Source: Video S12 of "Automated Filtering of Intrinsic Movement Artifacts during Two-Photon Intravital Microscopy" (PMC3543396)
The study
The authors image nervous tissue in living, isoflurane-anaesthetised mice by two-photon microscopy. They test an ImageJ macro that scores each frame against a reference and is meant to discard frames distorted by breathing, heartbeat and other body movement.

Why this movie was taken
It compares processing steps on one brain recording made through a skull window at 15 frames per second. The mouse is CX3CR1-eGFP (green, microglia); Texas Red-dextran (red) labels blood vessels. Three panels show the same field: left, original video; middle, after two passes of a 3-neighbors filter (in groups of neighboring frames, the one with the highest dissimilarity score is dropped); right, the same filter followed by a Kalman filter, which uses previous frames as templates. Reference frames were generated automatically from the green channel. The middle and right panels carry a clock (0 to about 2 min 29 s) and a 12 µm scale bar.

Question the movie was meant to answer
How do the three versions compare in image motion, noise and visible detail of the cells and vessels over time?

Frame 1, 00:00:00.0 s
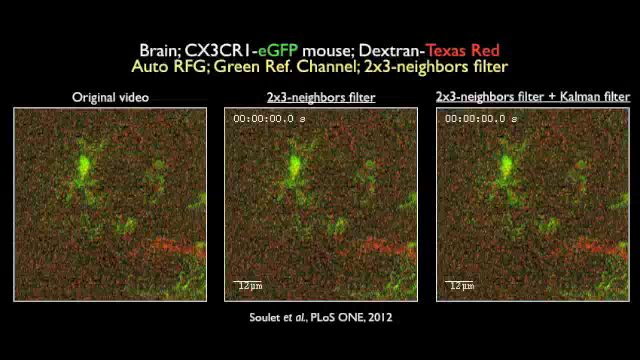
This is the cortex of a living, anaesthetised mouse, where microglia, the brain's resident macrophages, share the tissue with blood vessels. eGFP made from the Cx3cr1 locus fills the microglia, and Texas Red-dextran fills the plasma, so a vessel appears as its lumen. In other intravital work, resting microglia keep their cell bodies nearly fixed while fine processes extend and retract by roughly a micrometre or two per minute, sampling synapses, vessels and debris. Breathing and heartbeat shift the whole tissue far faster, within fractions of a second, and can mask or mimic that surveillance. The recording tests whether discarding displaced frames and averaging over time can separate the two.

At the start, one microglia shows a compact, elongated soma about 10 µm long, with several short branches at both ends, which suggests a ramified, surveying cell rather than a rounded, amoeboid one. The dimmer eGFP patches nearby are probably processes or parts of neighbouring microglia crossing the thin optical plane. A short stretch of perfused vessel, probably a capillary, lies below and to one side, with eGFP-positive material near its end; contact cannot be established here. The three versions look equally grainy, so the finest processes remain unresolved, and one frame cannot show motility or flow.

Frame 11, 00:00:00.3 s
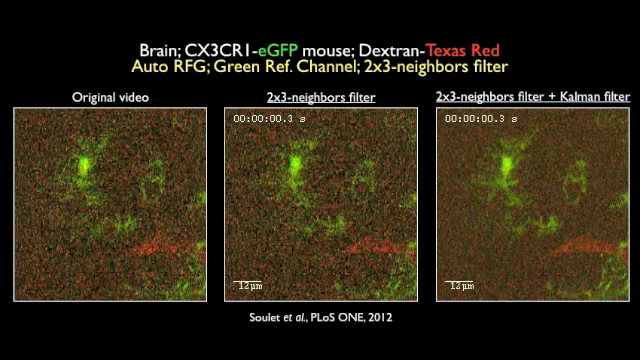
The capillary changes most here, while the microglia stay as they were. Within 0.3 s the plasma signal at the lumen's near end roughly doubles and reaches further toward the main microglia, so the lumen looks arched. The microglial soma moves less than about 0.25 µm, and its branches and the nearby tuft change no more than the noise between any two frames. At a micrometre or two per minute, a surveying tip would move only about 0.01 µm. Tissue moving through focus should have altered the microglia too, so passing red cells are a likelier cause: they exclude dextran, and the plasma gaps between them would make a single fast frame patchy. Few photons per frame add to this, and flow direction cannot be read.

A faint eGFP loop can now be traced beside the main cell, perhaps processes around an unlabelled cell body. The filtered version shows a similar brightening of the lumen. Kalman averaging lowers the noise and makes the branches look more continuous, because it builds on earlier frames.

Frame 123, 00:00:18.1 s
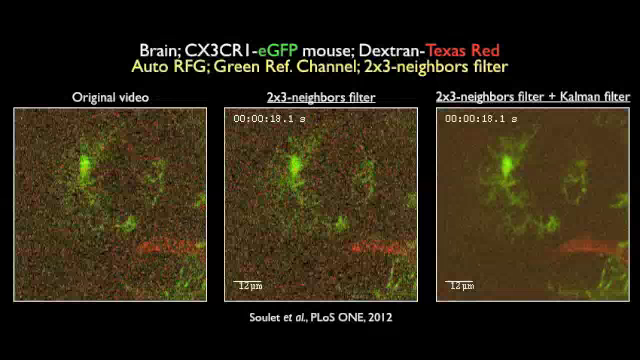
The microglia hold their position and form for these 18 s, with no visible directed process growth or retraction. At typical surveillance speeds, a tip would move only about 0.3 to 0.6 µm, too little to follow through this noise. Their branches brighten and fade from frame to frame without a lasting trend, which photon noise can explain. Averaged over many frames, the original shows the same lower branches and a complete eGFP loop, so they are real, stable structures. The averaged version makes them easier to trace; its slight softening at the end comes from video compression, not from the cells.

The plasma-filled lumen is about 4 to 5 µm wide, which fits a capillary, and swells near its end into a short upward arm, so the vessel may fork there. Its plasma signal flickers well beyond the background noise, and the two ends flicker independently while the soma stays steady. Passing red cells fit that better than shared tissue motion, although this frame rate cannot measure flow.

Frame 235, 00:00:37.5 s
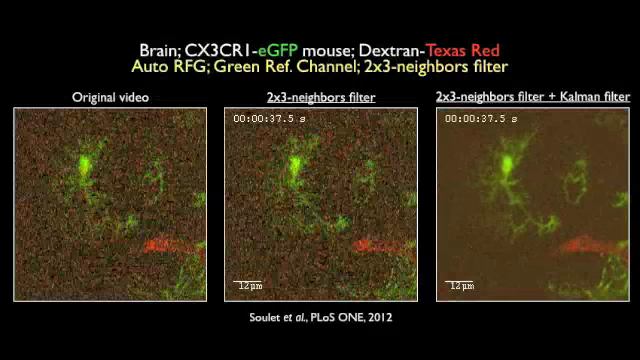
The microglia keep the same surveying posture, with no clear process growth or retraction. The main soma stays within about 0.2 µm of where it was, and by about 37 s since the start a typical tip would have moved only 0.6 to 1.2 µm, still close to what this noise hides. In the averaged version the lower branches appear as thin strands that run almost to the small eGFP tuft, so the tuft may belong to this cell's own arbor, although averaging could join separate depths. The strands stand out because noise has averaged away; the original, averaged over many frames, has contained them since the start. The eGFP loop looks complete, its lower part roughly 10 µm across, which would fit processes around an unlabelled cell body.

In the last second or so, the capillary's near end becomes clearly plasma-rich while its far end and the microglia do not change. A shared focus shift is therefore unlikely. Fewer red cells in that short stretch would let dextran-filled plasma fill the lumen, though their absence is inferred.

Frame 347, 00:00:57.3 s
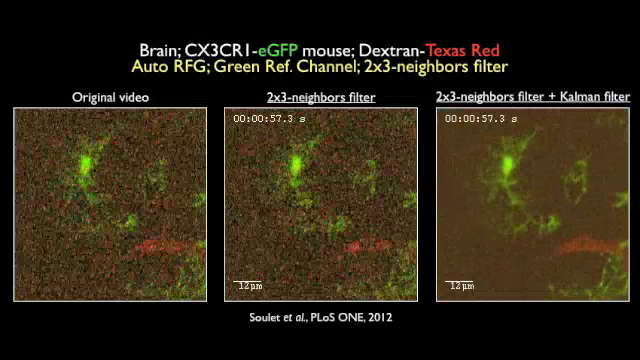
The capillary goes through a local, plasma-rich episode that lasts about 4 s. A patch roughly 6 µm long beside the possible fork stays about 1.7 times brighter than usual, then returns to its usual level within a second after about 41 s, without the lumen narrowing. The far end, the microglial soma and the tuft keep their brightness, which argues against focus drift or laser power. At capillary speeds of up to about 1 mm/s or more [PMC6610068], a single plasma gap would cross this patch in milliseconds. A bright patch that stays put for seconds suggests that few red cells entered it, perhaps because flow paused or cells took the other branch; in other cortical recordings most capillary stalls last under 8 s [PMC10495839]. Red cells are not labelled, so this remains a guess.

The microglia hold their territory. The loop stays continuous in frame averages of the original and fades only slightly, while the soma creeps by a small fraction of a micrometre, which fits slow tissue drift. A surveying tip would cover only 0.3 to 0.7 µm.

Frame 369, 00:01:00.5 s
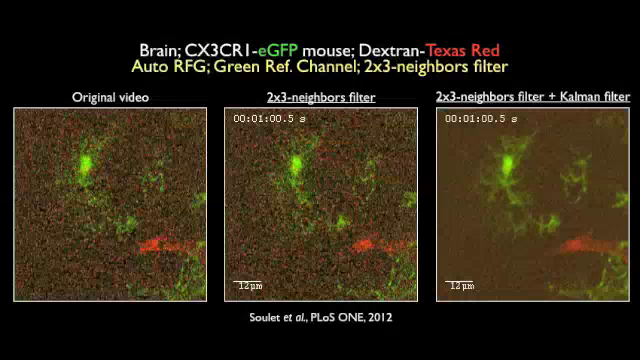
The capillary enters a second plasma-rich episode. Its lumen starts patchy and turns fairly dim and even, then from about 59.3 s the same short patch beside the possible fork brightens in the original and filtered versions and stays bright to the end, for about 1.2 s so far. It occupies the same place as the bright patch at 37 to 41 s. The far end of the lumen and the microglia do not change with it, so laser power, detection or a shared focus shift are unlikely causes. Red cells exclude dextran, so a local shortage of them, from a brief pause in flow or from uneven sharing at a fork, would fit. At 15 frames per second the cells themselves cannot be followed.

The microglia show no resolvable surveillance; a tip would move only 0.05 to 0.1 µm. The averaged version changes its branch detail abruptly at 59.3 s, but this is a video-compression refresh: the unaveraged versions show no matching change in the upper branches or in the bridge to the tuft.

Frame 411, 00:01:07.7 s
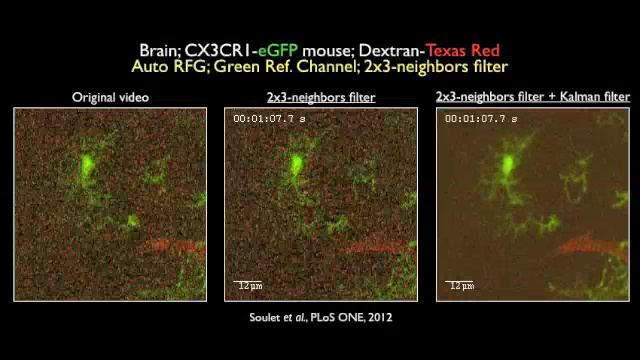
The capillary's plasma-rich episode ends: the patch stays bright until just after 61 s, about 2 s in all, then drops to its usual level within about half a second, with no lasting narrowing. The averaged version keeps a fading trace for a second or two because it carries earlier frames over. Neither the far lumen nor the microglial soma dims, so the change is not a general loss of signal or focus. A return of red cells would displace labelled plasma and lower the signal this quickly, but an ordinary plasma gap would have passed far sooner. A brief pause in flow, or red cells taking another branch, remains possible.

For the rest of the interval the lumen flickers in its usual patchy way. The microglia keep their arbor in place, and a typical tip would move only 0.1 to 0.25 µm. The eGFP loop is a continuous ring in frame averages of the original throughout, so nothing here requires processes to retract or regrow.

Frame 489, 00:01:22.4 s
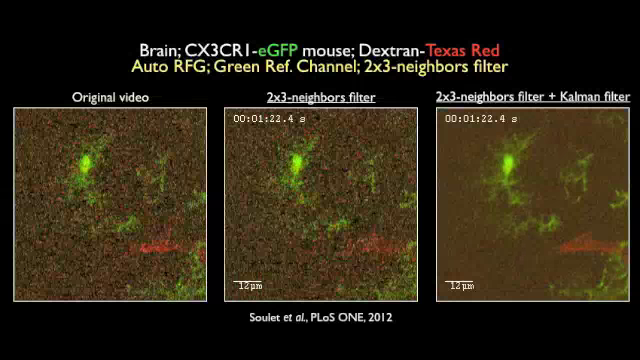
The microglia keep their somata and territories in place while the tissue creeps slowly past the focal plane. Since the start, the main soma has moved about 0.7 µm and the tuft and the arbor at the field's edge by a little less, all in the same direction. The eGFP loop has kept its path but its lower part has lost roughly a third of its brightness, while a fine branch at its top has become easier to see. Such gradual, mixed gains and losses, with a shared displacement, fit a slow change in depth better than coordinated retraction. A typical surveying tip could move 0.25 to 0.5 µm in this interval, so slight extension of that top branch cannot be excluded. Settling of the tissue or a slow change in vessel tone could drive the drift, though neither is shown. The loop appears to break abruptly in the averaged version near 81 s, but this is a video-compression refresh; the original retains the lower arc.

The capillary flickers between patchy, dim and bright frames, without another sustained plasma-rich episode or any lasting narrowing. Passing red cells and noise could both contribute.

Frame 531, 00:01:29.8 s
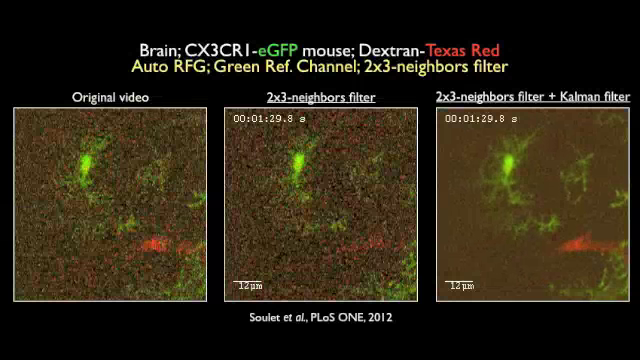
The capillary has its third and longest plasma-rich episode, and then the imaged field is abruptly displaced in the filtered version. The bright patch beside the possible fork returns at about 84.5 s and persists in the original to the end of the interval, for more than 5 s. As before, the far lumen and the microglia keep their brightness and position while it lasts. A stretch holding few red cells would explain this, whether flow paused or cells took the other branch; a focus shift would not.

The microglia themselves show no growth or retraction, and a surveying tip would move only about 0.1 to 0.25 µm. Until the last frame, slow drift is all that can be detected. In the last filtered frame, soma, arbor and capillary change together: the soma sits in a new place and the lumen becomes a faint slanted streak. The original, which is slightly out of step with it, still shows the old view, and the averaged version has not yet caught up. So sudden and general a change points to tissue or stage displacement, not to emptying of the vessel.

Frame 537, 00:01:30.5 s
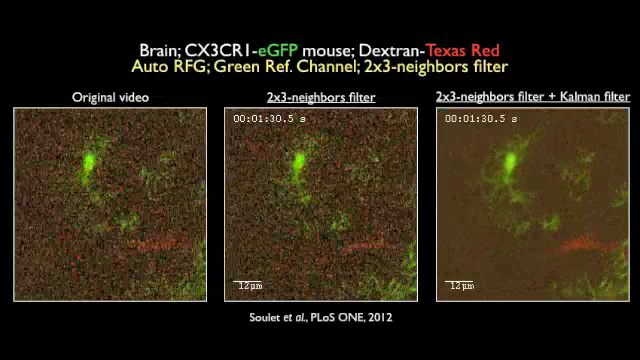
The tissue jumps relative to the focal plane, and microglia and capillary change together. In the original this happens in one step between 90.3 and 90.5 s; the filtered version has shown the new view since 89.8 s and keeps it. The microglial soma and the neighbouring arbors shift in the same direction by roughly 1 to 2 µm, the tuft spreads into a looser cluster, and an eGFP patch at the field's edge nearly vanishes. The capillary's bright, horizontal lumen gives way to a dim, more slanted section. A shift in plane alone would not replace these structures, so depth or tilt must have changed too. A surveying tip would cover only 0.01 to 0.02 µm in this time, and red cells could not move the microglia.

The new position outlasts a heartbeat, so a single pulse is unlikely. A breath or gasp, slipping tissue, or movement of the stage or focus could cause it, and the frames do not separate them. Because the displaced frames follow one another, comparing neighbours cannot remove them. The averaged version meanwhile blends old and new views, softening the loop, tuft and lumen.

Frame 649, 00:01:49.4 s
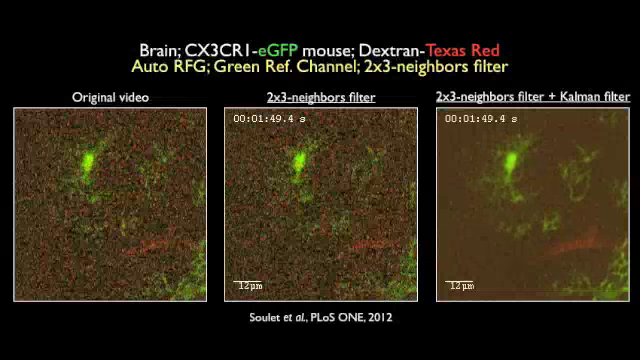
The tissue does not return after the jump at 90 s, so the microglia are now being sampled at a new depth or tilt. The main soma stays about 1.7 µm from its earlier place and tapers downward, yet its peak brightness is unchanged, which argues against bleaching. The tuft, the strands toward it and the patch at the field's edge lose roughly 40 to 50% of their signal, whereas the lacy arbor at the corner brightens slightly. The eGFP loop keeps a lower arc, but different branches fill its upper part. These changes appeared together in one step and then stayed, so they report displaced tissue, not retraction; a surveying tip would cover only 0.3 to 0.6 µm in these 19 s. In the averaged version the old view fades over the first seconds, and later softening of the loop near 101 s is a video-compression effect.

The capillary now appears as a dimmer, slanted section with an upward arm, which supports a fork. Its plasma varies between spots, patches and streaks, but no sustained bright episode occurs. Nothing shows constriction, since a different part of the vessel is in focus.

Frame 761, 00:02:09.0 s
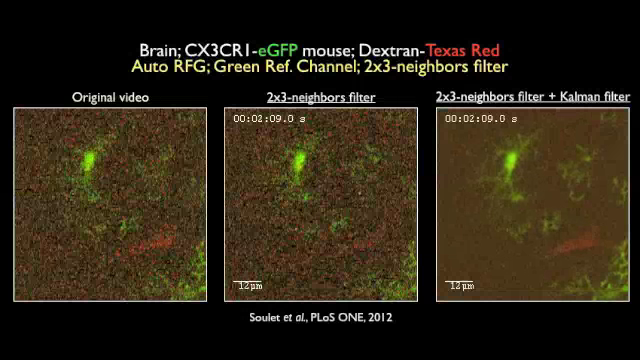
The microglia keep their somata and territories at the new depth, with only slow drift. Frame averages of the original show the same lower loop arc and lacy corner arbor throughout, while the patch at the field's edge loses about a further quarter of its signal and the soma moves by only about 0.2 to 0.3 µm. The averaged version appears to lose the loop's lower part, sharpen fine branches and shorten the lumen at about 122 s, all at once, but this is a video-compression refresh with no counterpart in the original. A steadily moving tip could have travelled 0.3 to 0.7 µm in these 20 s. Surveillance may be under way, but nothing longer-ranging or directed is visible, and a change in depth at 90 s prevents following any tip from the start.

The capillary's plasma alternates between a long slanted streak, a compact spot and a faint patch from frame to frame. Averaged over several seconds, the lumen keeps its length and slant, so there is no constriction. Passing red cells may cause the flicker, although the signal here is weak and noise contributes.

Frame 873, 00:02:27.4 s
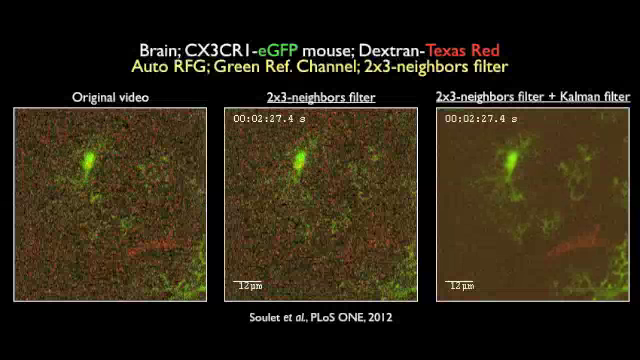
The microglia stay in place at the depth reached after the 90 s jump, and their arbors neither grow nor retract visibly. Averaged over many frames, the original shows the loop's lower arc, the main cell's upper branches and the lacy corner arbor with little change. The soma drifts by about 0.2 to 0.3 µm more and looks slightly smaller, as if its in-focus section were still shifting. A surveying tip would cover only 0.3 to 0.6 µm in these 18 s. The upper branches and loop change abruptly in the averaged version at 142 s, which again is video compression, so they give no evidence of a depth swing. The soma's steady peak brightness argues against substantial bleaching.

The capillary keeps its long, slanted section with an upward arm. Around 131 to 132.6 s its plasma nearly doubles for about a second in both unaveraged versions, then falls back. The microglia do not change with it, so it could be another brief shortage of red cells near the fork, shorter and weaker than the episodes before the jump. With so little signal, that reading is tentative.

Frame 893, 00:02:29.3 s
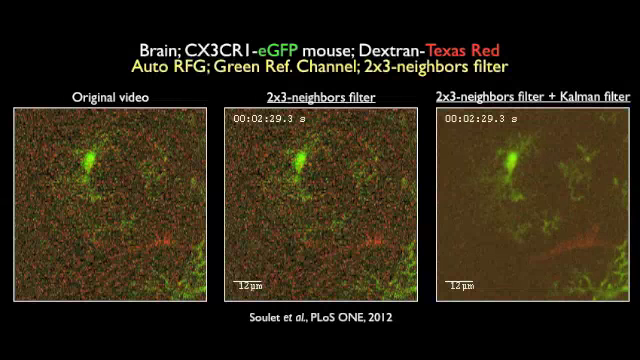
The microglia finish the recording in a ramified posture, with the soma fixed at the position reached after the 90 s jump. A surveying tip would move only about 0.03 to 0.06 µm in these 2 s, so no motility could be seen. The averaged loop thins slightly as the movie stops, but the recording's last image is simply held there, so this is not a biological change.

The capillary's plasma varies from frame to frame: a slanted streak breaks into separate patches, rejoins as a streak, and ends as a compact spot with a faint tail. The spots sit in different places along the same slanted path, while the microglial soma hardly changes. Plasma gaps between red cells, caught in single brief frames, would look like this, but so would a weak signal with few photons, and flow cannot be read. Over several seconds the lumen keeps its length, without lasting narrowing.

Averaging makes the stable arbors easiest to see, but neither surveillance nor blood flow is resolved.

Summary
Microglia survey the cortex with fine processes around a nearly stationary soma, while dextran marks the plasma inside a neighbouring capillary. For the first 90 s the arbor, the tuft and an eGFP loop keep their paths while the tissue creeps: the soma moves about 0.7 µm and the loop's lower part loses roughly a third of its brightness. The capillary, meanwhile, has three plasma-rich episodes in one patch about 6 µm long beside a probable fork: about 37 to 41 s, 59.3 to 61.2 s, and from 84.5 s until the jump. The far lumen and the microglia do not change with them, so a local shortage of red cells is likelier than a focus shift.

At about 90 s the whole field jumps in one step and does not return. The soma and neighbouring arbors shift about 1.5 to 1.7 µm, the tuft and its strands lose about 40%, an edge patch about half, and the lumen becomes a dim, slanted section. Unchanged peak soma brightness argues against bleaching. Slow drift then adds about 0.6 µm, for a total of about 3 µm. Tissue slip, a breath or a stage or focus movement could have caused the jump; the movie does not say which. Directed surveillance and flow speed were not resolved.

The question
The movie answers it partly. At 0 s all three versions are equally noisy. Neighbor filtering leaves single-frame noise almost unchanged but removes the worst frames: among the frames sampled, the most extreme 1% of soma displacements falls from about 0.5 to 0.4 µm before the jump and from 0.7 to 0.4 µm after it. It cannot remove slow drift or the lasting jump, because neighbouring frames share them. Kalman averaging lowers background noise about fourfold and gives the clearest arbors and loop. That costs time resolution: plasma-rich episodes linger for a second or two after they end, and after 90 s it blends old and new views for several seconds. Abrupt changes of fine detail in this version, such as the loop's apparent breaks at 81 and 122 s, come from video compression and are absent from the original.

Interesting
1. The eGFP loop surrounds a dark space about 10 µm wide. It could be microglial processes contacting a neuronal soma, as described in other work [PMC12157537]. Confidence is low, because processes at different depths could overlap. Z-stacks with a neuronal label, followed by electron microscopy, would test it.

2. The main soma shifts about 3 µm overall, the tuft about 2.3 µm and the arbor at the field's edge about 2 µm. A soma slanted in depth and sectioned at changing levels, or tissue tilt, could explain the difference; active soma movement is unlikely, since more than half came in one step shared by everything. Confidence is high that the field was displaced, and low about what displaced it. Breathing and stage records with repeated z-stacks would tell.

3. The plasma-rich patch stays put for 2 to 6 s, far longer than a plasma gap needs to cross it at usual capillary speeds. It could be a brief stall, since most cortical stalls last under 8 s in other work [PMC10495839], or red cells taking the other branch at the fork. Confidence that the change is local to the vessel is high, but in a stall only low. Fast line scans along both branches with labelled red cells would distinguish these.

